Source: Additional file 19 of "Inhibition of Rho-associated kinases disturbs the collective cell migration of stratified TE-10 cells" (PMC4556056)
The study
The authors grow TE-10 cells, a line from a human esophageal squamous cell carcinoma, at high density on glass so that they pile up into a layered sheet. They scrape away about half of the sheet with a glass slide, film the remaining edge, and test what Rho-associated kinases (ROCKs) and RhoA do in its movement.

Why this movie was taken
It shows cells transfected with siRNAs against ROCKs (set #1, the pair ROCK1-#1 and ROCK2-#1), for comparison with cells given a non-silencing siRNA. It is a single phase-contrast view with no fluorescent marker; a separate file shows nuclei. The paper says time-lapse images were taken every 15 or 30 min for 48 h, starting 24 h after wounding; the interval for this file is not stated, but about 96 distinct frames would fit 30 min. No clock or scale bar is visible in the first and last frames.

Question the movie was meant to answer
How do the edge of the sheet and the cells behind it behave over time when ROCKs are targeted by siRNA?

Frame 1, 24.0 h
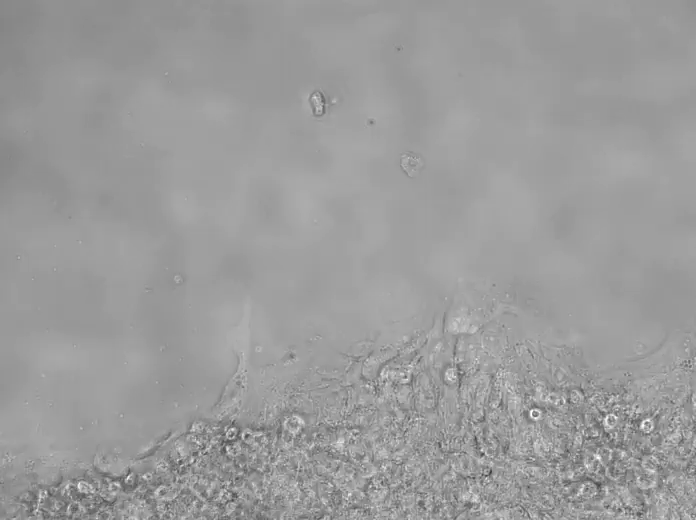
TE-10 cells form a crowded, stratified sheet here, with basal cells gripping the glass and others piled above. Scraping gives the edge open glass to enter. In migrating epithelia generally, front cells push out actin-rich lamellipodia and pull on the substrate, while cadherin junctions pass that pull to followers. ROCKs, acting downstream of RhoA, raise myosin II activity, and so drive rear retraction, tension along the free edge and tension between neighbours. With both ROCKs targeted by siRNA, the movie asks whether the edge still advances, and whether the cells behind follow as one sheet; knockdown itself cannot be judged from this view.

At 24 h after wounding the edge is already uneven, so it has probably begun advancing, although the original scrape line is not marked. Flat, spread cells form a broad lobe ahead of the dense layer, and many behind its tip are elongated toward the open glass. Beside it, one cell extends a long, thin process; this could reflect weak contractility, but leader cells can look similar. A smooth concave margin elsewhere suggests that some edge tension remains. Refractile round cells sit on or in the thick region, either dividing, dying or loosely attached. Two isolated cells or remnants lie on the glass. Speed and cohesion cannot be read from one frame.

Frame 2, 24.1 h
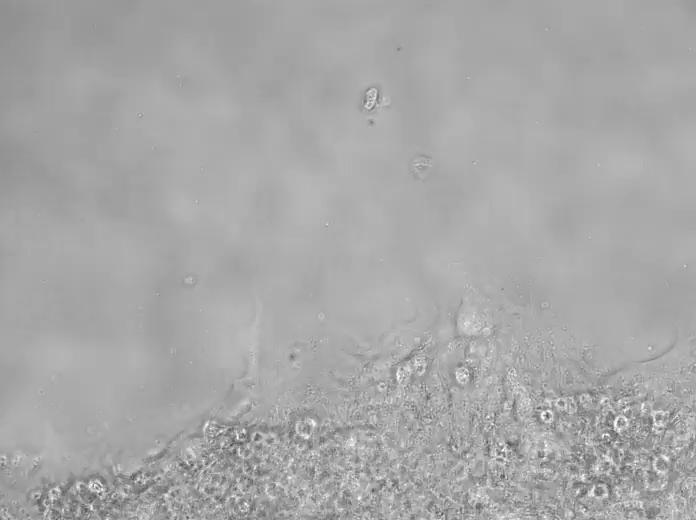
The sheet has not measurably advanced over this first imaging step, probably about half an hour. The broad lobe, the concave margin and the refractile cells behind it all shift sideways together, as do the long process and one of the isolated cells on the glass, while specks in the optics stay put. That is a displacement of the field, not migration. Cells in the lobe also look less sharply outlined and the concave margin crisper, most likely from a change of focus, so this is not evidence that cells lost their elongation or tightened the edge.

The long process persists, so its cell has neither withdrawn it nor detached; slow retraction would fit weak ROCK-driven contraction, but one step is too short to test that. One isolated cell does move relative to its neighbour, by about two of its own widths. That is probably too fast for crawling, so it is likely loosely attached and drifting, and its displacement says little about ROCK-dependent motility.

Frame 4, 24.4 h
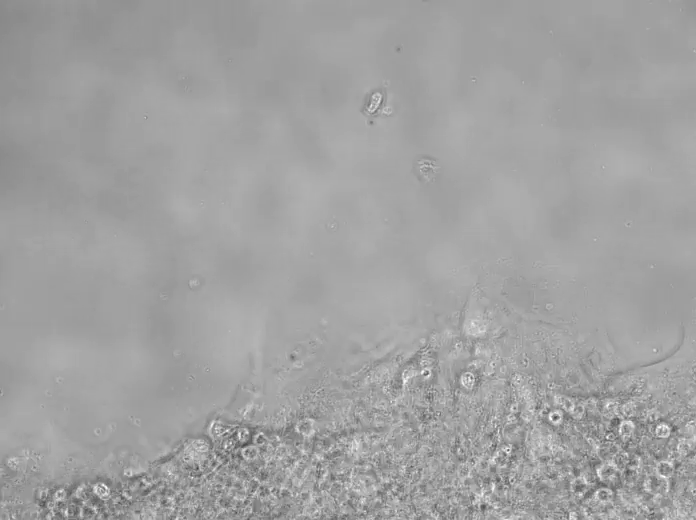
The sheet still shows no net advance. The concave margin and the refractile cells behind it are displaced sideways about as far as the isolated cells on the glass, so most of the apparent movement is again the field.

The lobe may be an exception. Its foremost thick cell had a rounded front and now tapers forward along a straight side, with thin, flat lamella visible ahead of and beside it. This would fit actin-driven protrusion, which needs Rac and Arp2/3 activity more than ROCK, but the outlines are also sharper, so better focus could be revealing a lamella already present. The cell's body has not followed, so protrusion, if real, has not yet become translocation.

The concave margin keeps its smooth arc, consistent with some persisting edge tension. The long process is fainter but not clearly withdrawn. The two isolated cells now keep their spacing, so the earlier displacement was brief, not sustained crawling.

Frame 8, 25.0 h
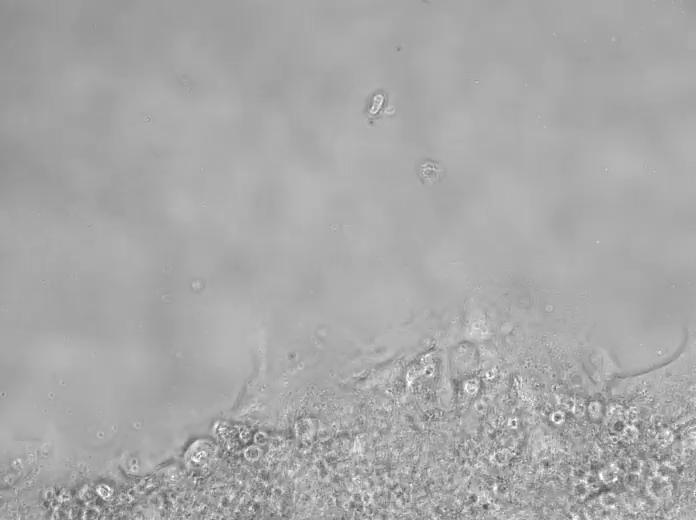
The sheet still makes no net advance: the edge keeps its position relative to the isolated cells on the glass. Instead, two cells at the front are in mitosis.

Just behind the foremost thick cell of the lobe, a smooth, pale, rounded outline now stands out, and on the concave margin another cell has become distinctly round with a clear rim. In the companion H2B-GFP movie of the same field each holds a condensed plate of chromatin, so both are rounding for division, not merely swelling or loosening. Mitotic rounding generally needs cortical RhoA and myosin II tension, so some contractility probably remains.

The protrusion I suggested at the lobe looks doubtful. The foremost thick cell is blunt again, and the thin lamella outlined beside it has faded. Its front either withdrew within about half an hour or was only revealed by focus; neither amounts to sustained, adhesion-stabilised protrusion.

The long process keeps its length and curve, and its cell's nucleus keeps its place, so the earlier fading was optical. An hour without visible shortening fits weak ROCK-dependent retraction, but also stable adhesion to the glass.

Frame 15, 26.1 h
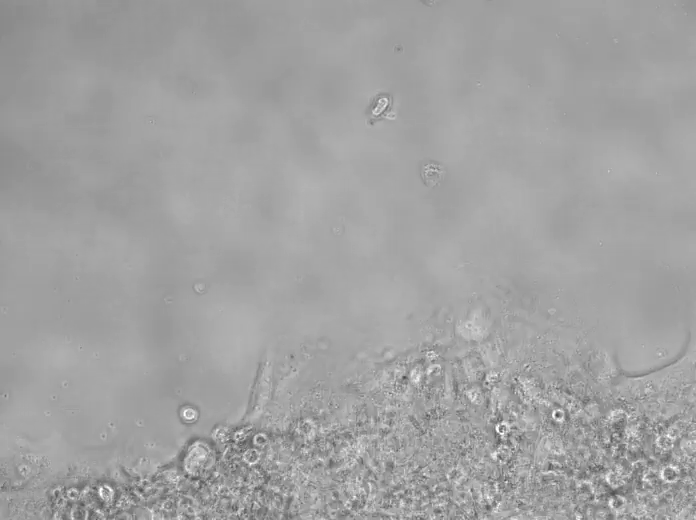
The sheet still gains no net ground on the glass, while cells at its front go through mitosis. In the lobe, the smooth rounded outline behind the foremost cell is no longer distinct in phase contrast, but the companion H2B-GFP movie still shows a condensed chromatin plate there, turned toward the direction of advance. That cell is therefore still dividing, not flattening. In the large rounded cell at the concave margin, which stays round, the plate has by now lost its sharp outline; anaphase is possible, but neighbouring nuclei overlap. The foremost cell of the lobe stays blunt, so this part of the front is not pulling forward.

About midway through the interval a small refractile body sits on the rim of that rounded cell, and by 26.1 h a similar body lies just ahead of the margin. It has most likely been shed, although a floating body settling there is possible. No clear nuclear label marks it, so it may be a fragment, a dead cell or an unlabelled upper-layer cell. Passive release would say little about ROCK-dependent crawling.

The cell with the long process begins to move: its nucleus shifts forward and sideways by just under one rounded-cell diameter. The base of the process meets the lobe in a smooth concave arc, hinting at residual edge tension, though blurring of the cell beside it contributes.

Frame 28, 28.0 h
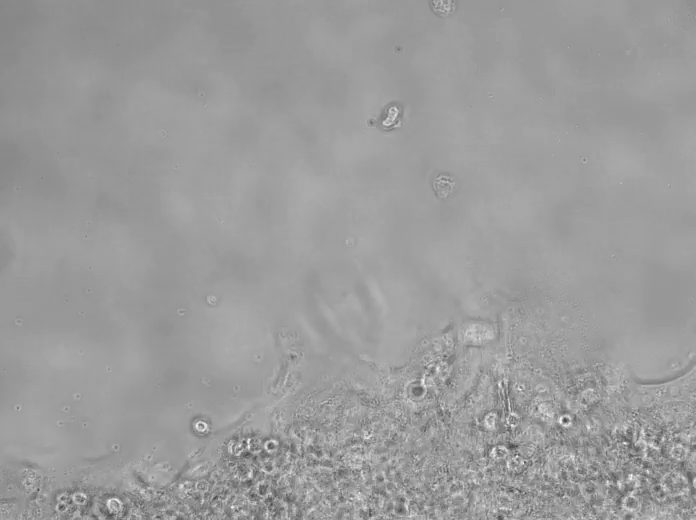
The cell with the long process now translocates while the rest of the front mostly stays put. In the companion H2B-GFP movie its nucleus moves forward by nearly three rounded-cell diameters in about two hours; in phase contrast its body gathers toward the tip and the thin process behind and ahead becomes short. This cell therefore brings its body forward efficiently. Residual ROCK, or other activators of myosin, could drive that, and it argues against a general block of retraction.

The large rounded cell at the concave margin shrinks by 26.7 h and is gone by 27.4 h, leaving thin, smooth-edged lamella in its place. With a chromatin plate seen earlier and condensed masses in its place now, it has most likely finished mitosis and respread, though daughters overlap their neighbours. This membrane meets the base of the moving cell along a shallow arc, so the two may be mechanically joined.

In the lobe, the dividing cell behind the foremost one separates its chromatin into two sets at about 26.7 h, and the daughters merge into the cells around them. The foremost cell becomes broad and squared but barely advances. Behind it, a spindle-shaped cell aligned with the front becomes distinct, and a refractile cell at its base moves forward by about its own width. The shed body keeps station with the isolated cells, so it is not crawling.

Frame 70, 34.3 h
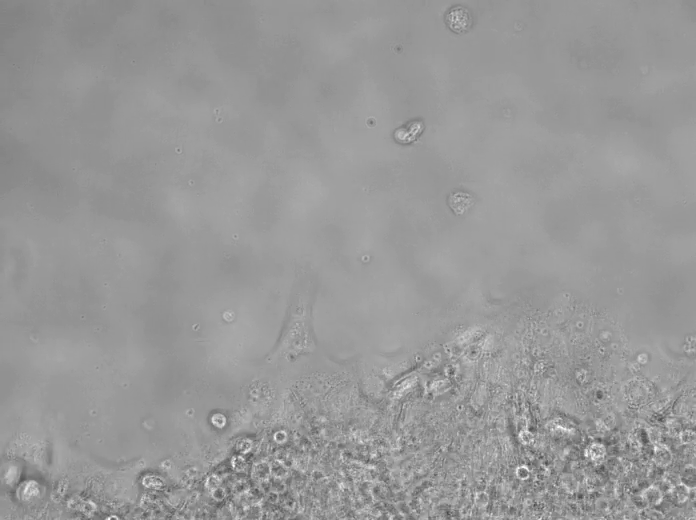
The sheet is now advancing slowly: the margin between the long process and the lobe gains roughly two to three rounded-cell diameters over six hours, measured against the isolated cells on the glass, and refractile cells behind it move forward too. ROCK-targeted cells can therefore still advance together.

The cell with the long process acts like a leader. Its rear shortens as the margin catches up, its body becomes triangular by 30.1 h, and from about 32 h a long, tapering extension reaches forward. Its body moves much less, so protrusion outpaces translocation, as weak contractility might produce, but smooth arcs on either side suggest it still bears tension with its neighbours.

The smooth arc on the far side of the lobe persists past 30 h, then disappears as cells spread into it. The lobe broadens on that side, while its old foremost cell flattens and slips sideways, so leadership is not fixed.

The "shed" cell moves forward with the margin, so it was probably still tethered or resting on thin lamella, not lying free on the glass.

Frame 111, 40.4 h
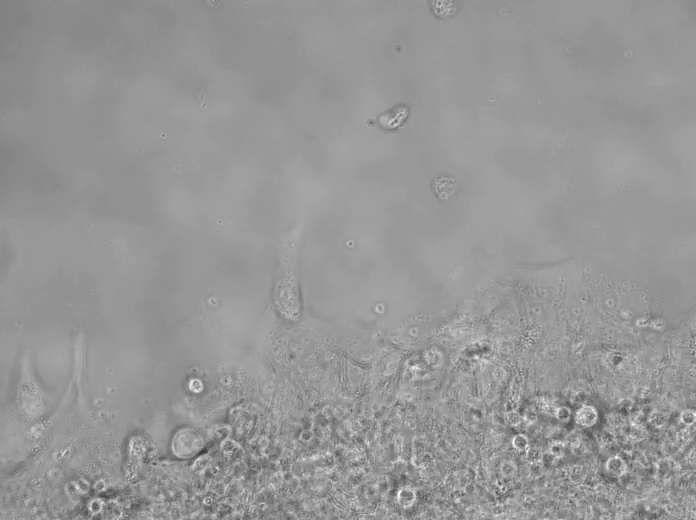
The sheet keeps advancing, most of all on the lobe's far flank. Relative to the isolated cells on the glass, the margin there gains about two rounded-cell diameters, and nuclei in the companion H2B-GFP movie fill in behind it by two to three. At the lobe's tip only the lamella gains, its curved rim visible from 36.4 h, while the nuclei hold station. So the front is widening sideways and the former arc has become a site of collective advance. Nuclei behind the leader also gain about one diameter, so flat followers keep up.

The leader alternates between extending and bringing up its rear. Its trailing feet change from 35 to 38 h, then its rear gathers into a smooth oval body by 39–40 h while the front stays long and thin. Its nucleus gains about one diameter, so it still translocates; residual ROCK or other myosin activators could drive this.

Leadership also spreads. In the formerly concave margin, a flat cell and then a neighbour extend long, narrow processes by 37–38 h, with smooth arcs at their bases.

A large rounded cell newly appears at that margin at 40.4 h. A narrow plate of condensed chromatin in the nuclear movie identifies it as a cell in mitosis.

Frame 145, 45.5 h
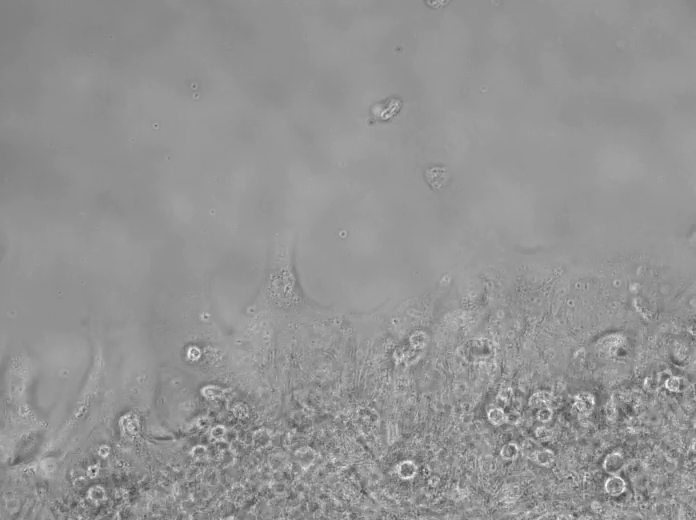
The leader stalls while its followers and the lobe's outer flank move up. Measured against the isolated cells on the glass, the leader's body and nucleus gain nothing and its long front shortens. The margin closes around it, turning its oval body into a broad-based triangle. Smooth arcs join it on both sides, clearest from 42.9 h, so it is probably still mechanically coupled to its neighbours and the edge retains tension, despite ROCK targeting. The lobe's central rim gains little, but its outermost flank gains one to two rounded-cell diameters as nuclei there move forward in the companion H2B-GFP movie. Some refractile cells behind the leader and beside the concave margin move forward by about one diameter.

The two narrow processes in that margin fade by 42–43 h, and tapered extensions are distinct there again by 45.5 h, without clear net gain: cells probably protrude and withdraw repeatedly.

The large rounded cell divides. Its chromatin plate splits into two sets at about 41.4 h, and it has respread by 42.0 h. Chromosome segregation and respreading within about an hour suggest that division is not blocked in this cell, though its knockdown level is unknown. In the lobe, another cell develops a refractile, crescent-shaped cap from about 43.8 h, perhaps rounding, swelling or overlapping a neighbour.

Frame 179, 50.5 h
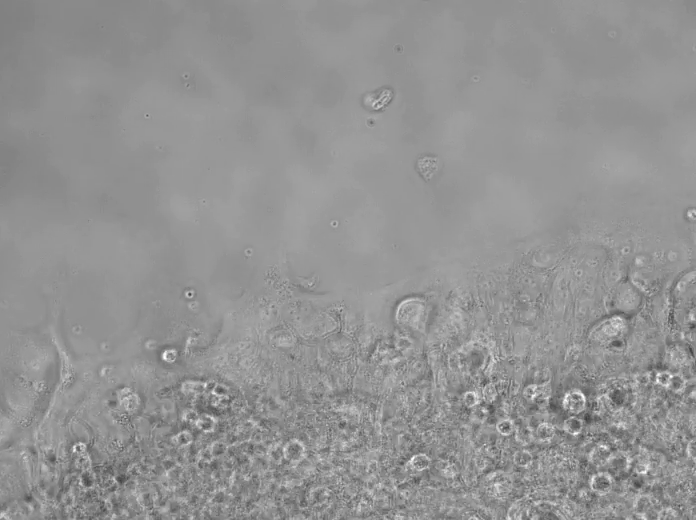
The sheet is absorbing its leader, and several edge cells divide. Measured against the isolated cells on the glass, the leader's body scarcely advances: its long extension fades from 47 h, only a short spike remains at 48.9 h, and by 50.5 h it lies nearly flush with cells filling in beside it. That fits withdrawal at the tip plus followers catching up. The smooth arc toward the lobe persists, so edge tension probably does too.

The lobe's far flank gains about one to one and a half rounded-cell diameters behind a broad lamella, and elongated cells behind it lie along the direction of advance. The refractile upper cells do not keep pace here, so this gain is probably driven by spread basal cells.

In the formerly concave margin, one process bends and shifts sideways more than forward. Beside it, two cells round up and divide in succession: chromatin in the companion H2B-GFP movie splits into two sets in one at about 47.5 h and in the other at about 49 h. Near the arc, another nucleus forms a three-armed chromatin plate at 46–47 h, then at least three masses by 48 h, most likely a tripolar division that phase contrast hardly shows. A neighbour domes up from 48 h and holds a condensed plate from about 49 h to 50.5 h, so it is in mitosis, not swelling. A round cell ahead of the lobe moves sideways within an hour, probably drifting.

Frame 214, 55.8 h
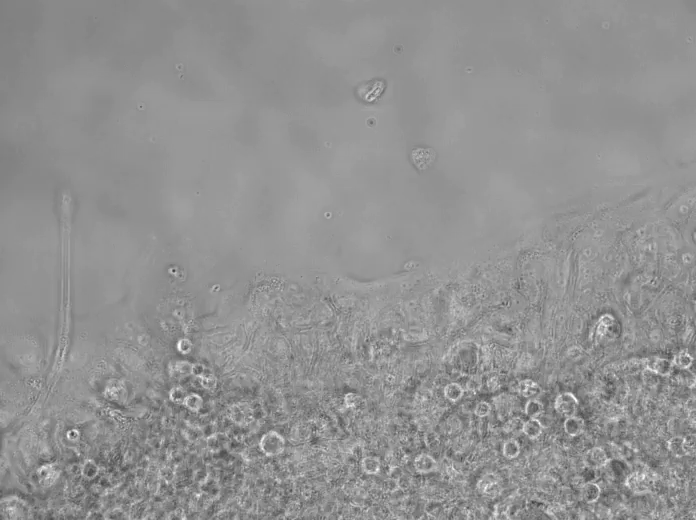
The edge advances unevenly: one cell sends out a very long process while its body lags behind, and the lobe broadens. Measured against the isolated cells on the glass, the bent process in the formerly concave margin straightens and its tip gains roughly five to six rounded-cell diameters, mostly by 54 h, then stalls. The thickening at its base gains under one diameter, and no labelled nucleus enters the shaft in the companion H2B-GFP movie. Protrusion outpaces translocation, as expected if weak ROCK-myosin contraction limits rear retraction, although this leader-like shape alone does not prove it.

The lobe's far flank moves forward behind thin, spread cells. The margin around the former leader barely gains, and its smooth arc persists. Refractile upper cells stay in place or slip slightly rearward, supporting advance by basal spreading with little carriage of the upper layer.

Two cells complete division. A margin cell in the lobe rounds and separates its chromatin at about 52 h. The domed cell between leader and lobe keeps a compact chromatin plate until about 53 h, forms two masses by 54.1 h, is two-part in phase contrast and flattens by 55.8 h. Its plate persisted for at least four hours, so this was a prolonged mitosis; chromosome misalignment or difficult rounding in a crowded sheet could delay it, and ROCK loss is only one possible reason.

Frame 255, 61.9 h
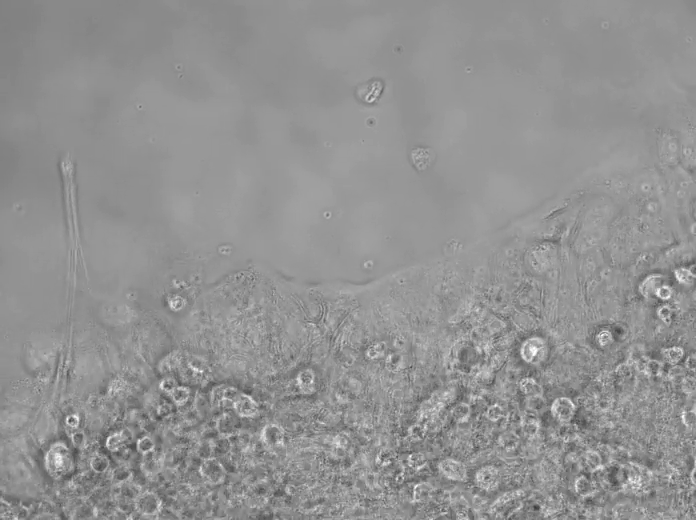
Edge cells divide, one of them abnormally, while both flanks of the sheet advance. Beside the long process, a cell rounds by 57.8 h, becomes an adjacent pair by 58.9 h and is no longer round by 59.8 h; in the companion H2B-GFP movie its chromatin plate splits into two sets. Mitotic rounding and furrowing usually use RhoA and myosin II, so this cell probably retains enough contractility, though knockdown level is unknown.

The former leader's margin domes up, forms several rounded parts by 58.9 h and flattens by 59.8 h. Two unusually large, touching nuclei there become a single cross-shaped chromatin figure at 57–58 h, then at least four separate masses by 58.6 h. This is a multipolar mitosis in a probably multinucleate or polyploid cell, not blebbing. The masses stay clustered after the cell flattens, so cytokinesis may have failed.

The long process shortens until about 58 h, then its tip extends to a net gain of about two rounded-cell diameters while its base lags. A side branch joins it to a flat neighbour at 58.9 h and thins to a strand by 61.9 h, so the process may not belong to one cell. The central smooth arc persists. Ground is gained on the lobe's far flank, by one to two diameters, and by about one along the margin between the process and the former leader.

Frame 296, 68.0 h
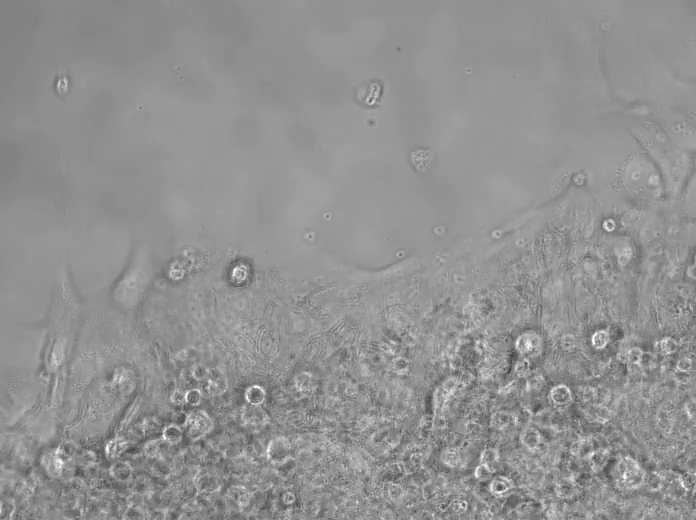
The cell front at the end of the long process keeps outrunning its base, and the link between them is giving way. Its tip gains about four rounded-cell diameters against the isolated cells on the glass, while the shaft thins from paired strands to a barely visible thread, leaving a small compact body ahead and a tapered, spindle-shaped base. This fits continued protrusion with poor rear retraction, as expected from weakened ROCK-myosin contraction. The compact body has no detectable nuclear signal in the companion H2B-GFP movie, so it is more likely a cytoplasmic front than a separating cell, unless that cell is unlabelled.

Beside it, a flat neighbour raises a tapered extension from about 64.8 h, and smooth arcs join the two, so the front there stays coupled. The margin beside it gains about one diameter; the central arc flattens and gains under one. A cell rounds in that arc from 63–64 h and is gone by 66.9 h. Its chromatin forms a plate until about 64.6 h, so it was in mitosis, but daughters cannot be separated from overlapping nuclei.

At the former leader's margin a cell turns granular at 65.9 h, then becomes a round, refractile body with a small, intense chromatin spot that shows no division. Blebbing death is more likely than mitosis. The lobe's far flank sends thin extensions outward, while most refractile upper cells behind the lobe barely move.

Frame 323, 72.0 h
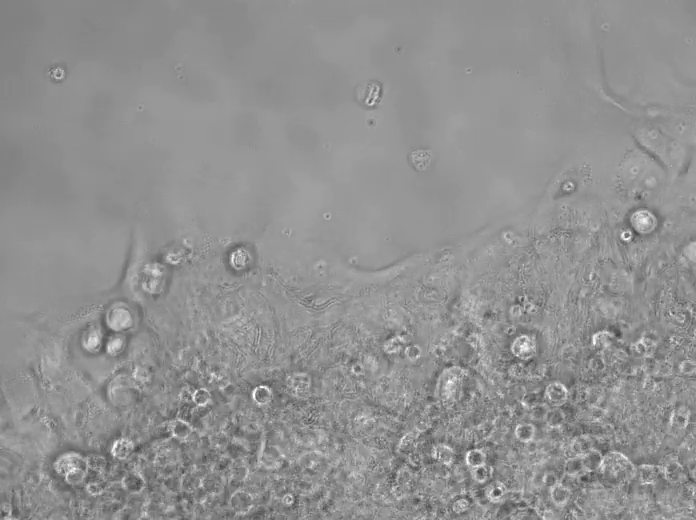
The long process finally gives way, and several edge cells divide while the sheet advances little. The connecting thread and its spindle-shaped base are lost from view by about 69.3 h. The compact body ahead gains less than one diameter, becomes rounder and stops after 69.9 h. It still shows no nuclear signal in the companion H2B-GFP movie, so it is probably a severed cytoplasmic fragment, and its earlier gains should not be credited to the sheet. The base has probably retracted or flattened into its neighbours.

Near there, a cell domes up by 71.4 h and three adjacent round bodies follow at 72.0 h. The nuclear movie shows two small chromatin sets in the lower pair and a separate condensed plate in the third, which rounded up independently. This is therefore best read as one ordinary pair of daughters beside another mitotic cell, not a tripolar division. A cell next to the flat neighbour also rounds and separates its chromatin into two sets; the flat neighbour itself keeps an ordinary interphase nucleus and its thin front extension.

In the lobe, a pair present at 68.7 h fades by 69.9 h; its chromatin had just split, so these are daughters respreading. An adjacent cell rounds with condensed chromatin and is still round at the end, without visible anaphase.

The central arc barely moves and upper cells hold station. Division continues at the edge, so slow advance here is not a general arrest of the cells.

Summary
A stratified sheet normally advances when basal edge cells protrude and grip the glass, myosin contraction brings up their bodies, and junctions pull followers along; ROCKs raise that contraction. Here the ROCK-targeted edge made no net advance from 24 to 26 h. A leader then carried its nucleus forward by nearly three rounded-cell diameters by 28 h, gained more slowly to 40 h, and was absorbed by neighbours by 50.5 h. From about 34 h, thin, spread cells on the lobe's far flank made much of the gain. In the formerly concave margin, a process lengthened greatly by 54 h while its base lagged; its link was lost by 69.3 h, leaving a detached body without nuclear label. Edge cells divided from the start to the end of the movie. End-to-end, measured against the isolated cells, most of that margin and the far flank gained roughly six to eight rounded-cell diameters; the lobe tip gained about two.

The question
Largely answered for this field. With ROCKs targeted, the edge advances slowly and unevenly but stays largely continuous (25.0, 40.4, 55.8 and 72.0 h). In the paper's non-silencing control movie, the nuclear front advances about nine to twelve diameters along its whole width; here it advances about half as far on average, and much less evenly. The frames I examined of that control also lack any process as long as the one at 55.8 h. Individual edge cells here can send out processes that outrun their bodies, as weak rear retraction would predict; knockdown of RhoA or ROCK1 impairs the rear in cancer cells migrating in 3D matrix (PMC6863396). Yet the first leader did bring its body forward, and smooth arcs suggest tension persists along parts of the edge. Flat cells follow and fill in, while refractile upper cells advance much less. Knockdown level and forces remain unseen, the control comparison is one field each without correction of the control for field shift, and attribution needs the second siRNA set.

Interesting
First, the layers seem to uncouple. In the concave margin, refractile cells lie almost at the edge at 25.0 h but well behind flat cells at 72.0 h, and round cells in the upper layer shift by less than a diameter over ten-hour spans. Clusters of round cells in the control shift farther across the field with the sheet. Basal cells may slide beneath a passive upper layer; moderately sure, since thinning by spreading could look similar. Mosaic labelling with confocal tracking of each layer, with and without ROCK siRNA, would test it.

Second, some edge mitoses are abnormal. A three-armed chromatin plate at 46–47 h and a cross-shaped one at 57–58 h, which forms at least four masses, are multipolar; another plate persists for at least four hours before dividing. Many other edge cells divide into two, and the three bodies at 72.0 h are a pair beside another mitotic cell. ROCK inhibition or depletion causes multinucleation in BRCA2-deficient cells, and ROCK inhibition is followed there by multipolar spindles (PMC10185344), but tumour aneuploidy alone could explain this. Counting multipolar figures with tubulin and histone markers in control and knockdown fields would distinguish these.

Third, the long process leaves a compact body that stops after 69.9 h and has no nuclear label. A front probably tore free when its rear could not follow; the separation is clear and a cytoplasmic fragment likely, unless the cell was unlabelled, but the cause is uncertain. A membrane label and siRNA-resistant ROCK would test it.

